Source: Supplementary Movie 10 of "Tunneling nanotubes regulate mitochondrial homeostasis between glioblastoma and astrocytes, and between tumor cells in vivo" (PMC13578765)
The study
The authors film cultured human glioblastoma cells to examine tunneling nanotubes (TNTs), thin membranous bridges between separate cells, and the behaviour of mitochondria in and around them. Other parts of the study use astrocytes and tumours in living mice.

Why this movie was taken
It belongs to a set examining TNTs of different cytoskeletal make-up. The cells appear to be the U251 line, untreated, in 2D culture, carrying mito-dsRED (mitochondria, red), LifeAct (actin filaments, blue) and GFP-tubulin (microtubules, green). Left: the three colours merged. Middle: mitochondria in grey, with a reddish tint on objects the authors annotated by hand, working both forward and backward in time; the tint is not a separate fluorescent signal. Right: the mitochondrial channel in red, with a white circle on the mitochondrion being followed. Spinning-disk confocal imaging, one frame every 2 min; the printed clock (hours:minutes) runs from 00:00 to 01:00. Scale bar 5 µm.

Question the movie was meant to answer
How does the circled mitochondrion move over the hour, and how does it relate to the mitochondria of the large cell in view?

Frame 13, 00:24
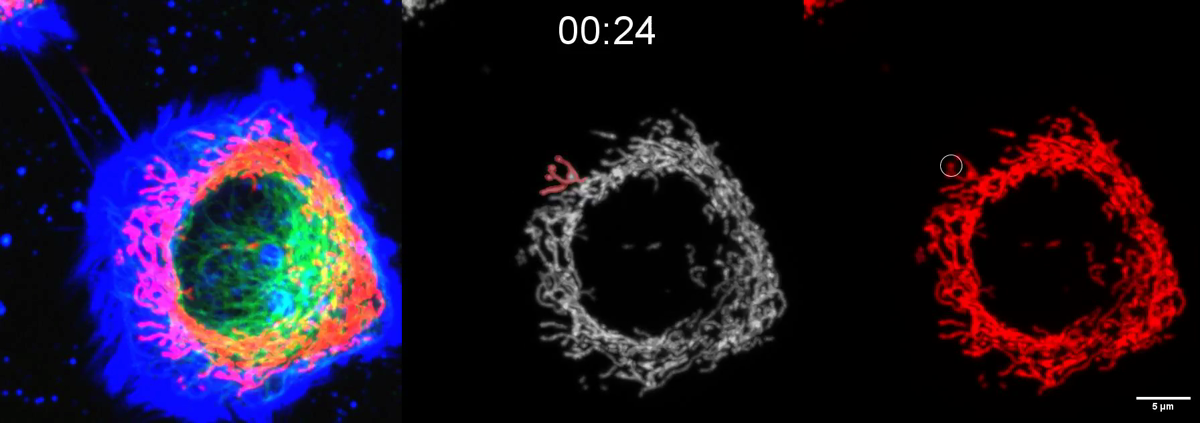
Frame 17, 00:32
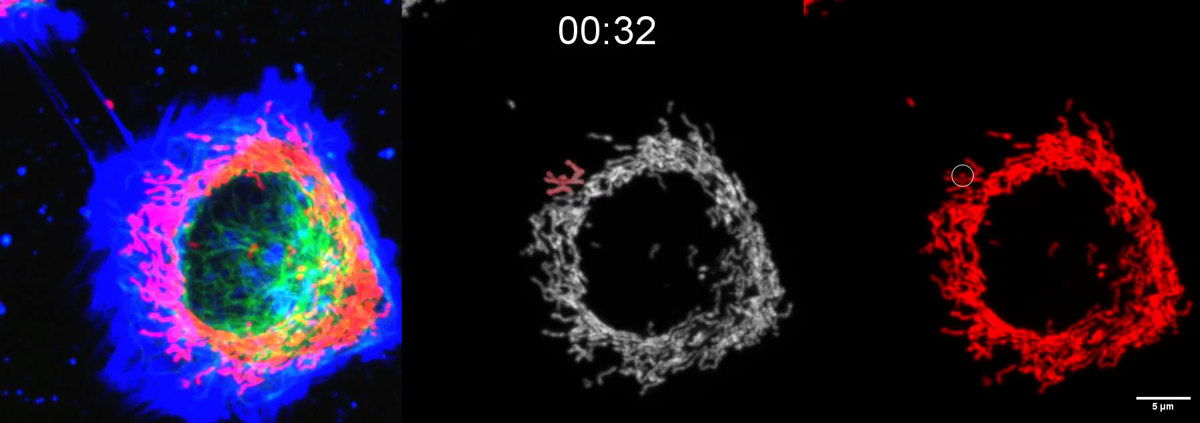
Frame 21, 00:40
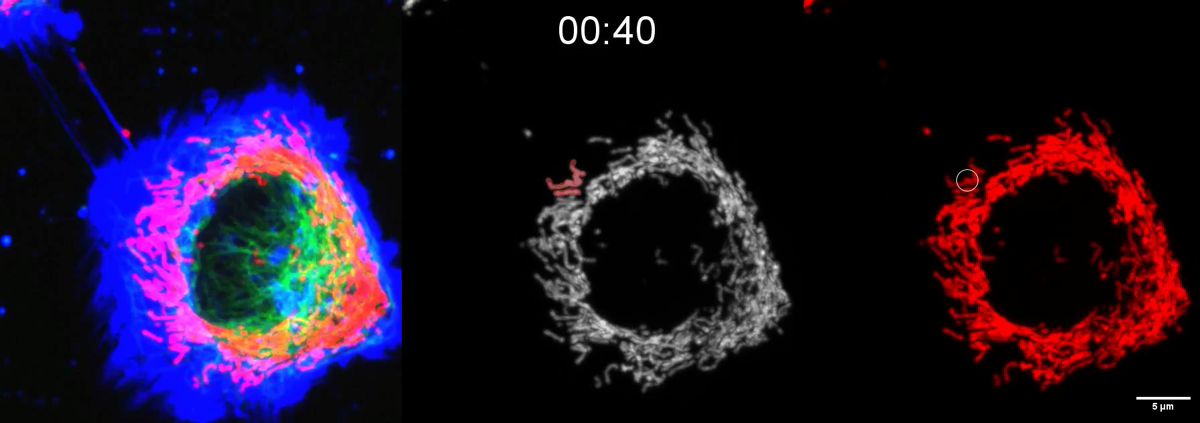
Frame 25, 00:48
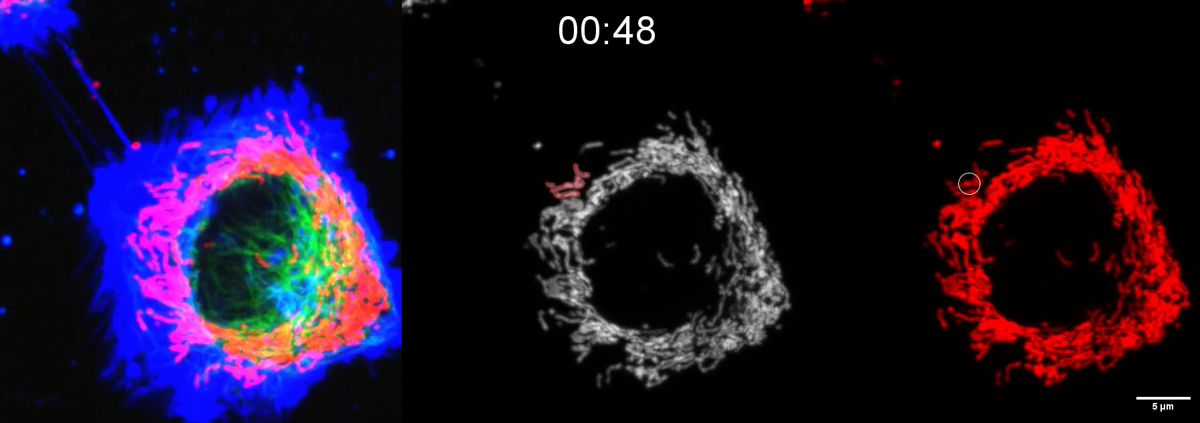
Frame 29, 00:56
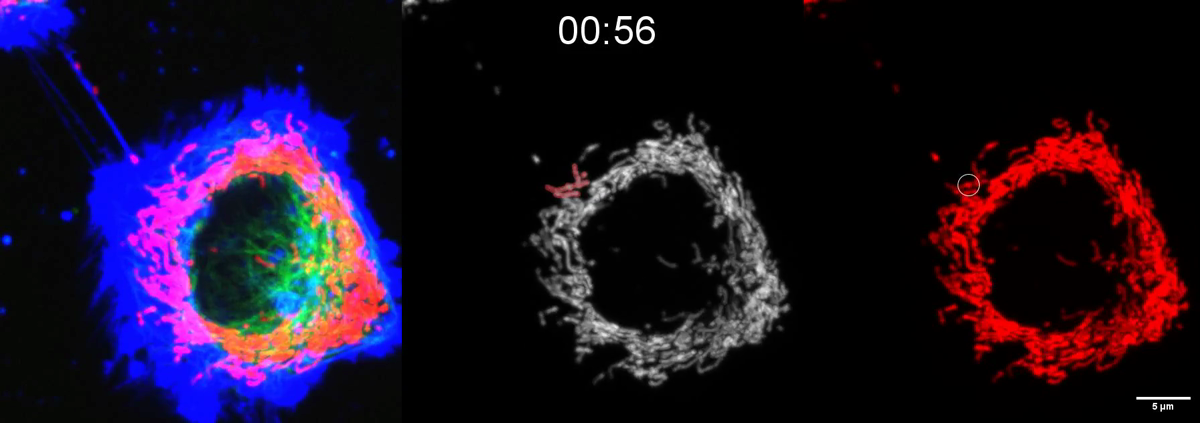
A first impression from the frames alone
Several mitochondria follow one another along a tubulin-poor TNT, then stall and reverse separately. Seen: after the first organelle enters the large cell, a second mito-dsRED body advances from about 00:22, followed by a third and a fainter trailing body. All move toward the large cell at first. Late on, the leader slows, the followers slip back, and finally the trailing body retreats while the third holds still. GFP-tubulin is not evident in the tube. Inference: a repeated, directionally biased supply along actin, with force or tethering acting on each organelle, fits better than one uniform conveyor. Polarised actin with a myosin could give the bias and local tethers the stalls. Alternatives are locally varying actin flow, several parallel tubes inside one apparent bridge, or rare microtubules below detection. All speeds are well under 1 µm/min, but speed alone does not identify the track.

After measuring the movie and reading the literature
Mitochondria cross in convoy, then stall
In one thin bridge with no visible microtubules, several mitochondria set out one after another toward the same cell; the followers stall partway within a few minutes of each other and slip back slightly, while the leader reaches the bridge's mouth and stays there.

No available test separates the possible causes, and everything below concerns one tube in one recording. The masked actin-drift test was not robust, the cargo-free neighbouring tubes gave no usable actin motion, and no inhibitor or raw data exist here.

What is seen is a convoy. A first organelle crosses at 0.39 µm/min, a leader follows at 0.47, and two more at about 0.24; all four tracked organelles go toward the large cell. Debris on the dish hardly moves. Tubulin is no brighter on the tube than beside it, except one frame of the Movie 7 rendering as the leader passes, so a rare microtubule cannot be ruled out.

The ending is partly as the first reader described. The leader slows because it has arrived: it sits a constant 0.74 µm inside the cell edge over the last four frames. The two followers stall partway, at frames 25.5 and 26.75, about 2.5 minutes apart with intervals that barely touch. That is close together, not demonstrably simultaneous. Afterwards the front follower's backward drift includes zero, while the rear one drifts back slightly, chiefly in the last frame. Movie 7 shows a still later body slipping back while the front follower holds. So the staggered retreat has some support, but it is small, and the order along the tube is also what stretching would give.

Independent forces on each organelle and a shared but uneven carrier both survive. The leader-follower gap falls from 7.4 to 6.5 µm and recovers, which disfavours a rigid conveyor. The two followers keep 2.6-3.3 µm apart, which favours something shared, yet step correlations weaken on detrending. I therefore answer 'cannot tell' on mechanism, and rate ordinary stop-and-go traffic with some tube stretch as most likely, about 0.5.

The paper already shows this event: Movie 7 is the same recording, with the leader tracked and the followers visible. The text reports stops, retrograde tracks and group travel. Its main Figs 1-2 and Supplementary Fig. 3 could not be opened; peer review page 18 held only a legend for another movie. Movie 7 is captioned GSC(-), so the cell line is uncertain. Uneven travel of several mitochondria in one nanotube was reported before in PC12 and SH-SY5Y cells. Convoys appear in 2 of 4 other independent movies, neither shown to be actin-only. What remains is the stall timing in a single bridge.

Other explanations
1. Separate motors or tethers on each organelle (first reader), about 0.3. For: changing L-B gap, staggered stalls, unequal speeds, T slipping while B holds. Against: B-C gap stays 2.6-3.3 µm from frame 23 on and the slips are small. No perturbation.
2. Common, non-uniform actin flow, about 0.1. For: unmasked texture drift 0.37-0.39, then 0.21-0.25, then about 0 µm/min. Against: masked intervals -0.76 to 0.46 (frames 12-20); masked correlation below the shuffled level in 20-26 (0.33 against 0.47); the window change flips the sign.
3. Undetected microtubules, about 0.1. For: limited colour sensitivity, one green excess. Against: otherwise no green above flank.
4. Several tubes in one bridge: compatible with all of these; cryo-EM in the paper shows bundles, not resolvable here.
5. Stage drift or pure artefact for the convoy: below 0.03.

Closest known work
Nearest: PMC13578765 (source, opened): same tube in Movie 7, and stops, retrograde tracks and groups in general. Left as new: only the timing of stalls in this one tube.
PMC4572865 (opened, passages): PC12; mitochondria move independently, unevenly, and meet before entering the cell; microtubule-containing tubes.
PMC6341166 (opened, passages): SH-SY5Y; several puncta travel one way at 0.05 µm/s, unevenly; proposes same-polarity actin and myosin per iTNT. Faster; no stall timing in what I read.
PMC11011538 (opened, passages): B-lymphoma; saltatory, bidirectional, about 28 nm/s, kinesin and myosin VI; microtubules present.
PMC10711657 (opened, passages): retrograde actin flow in pulled nanotubes; no flow-borne mitochondria in those passages.
PMC10598779: keyword search only, no match.

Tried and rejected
My own first draft said the followers halt together: narrowed, since the fits differ by about 2.5 min. Stepwise correlation as evidence of a common carrier: dropped after detrending. Unmasked actin drift: dropped after masking. Parallel tubes as actin control: measured, no coherent signal (frames 1-11 gave 0.09 µm/min, r 0.33 against 0.30; later windows below shuffled level). LifeAct step riding with the leader: erratic. Stage drift: rejected. Movie 7 as replicate: rejected, same recording.

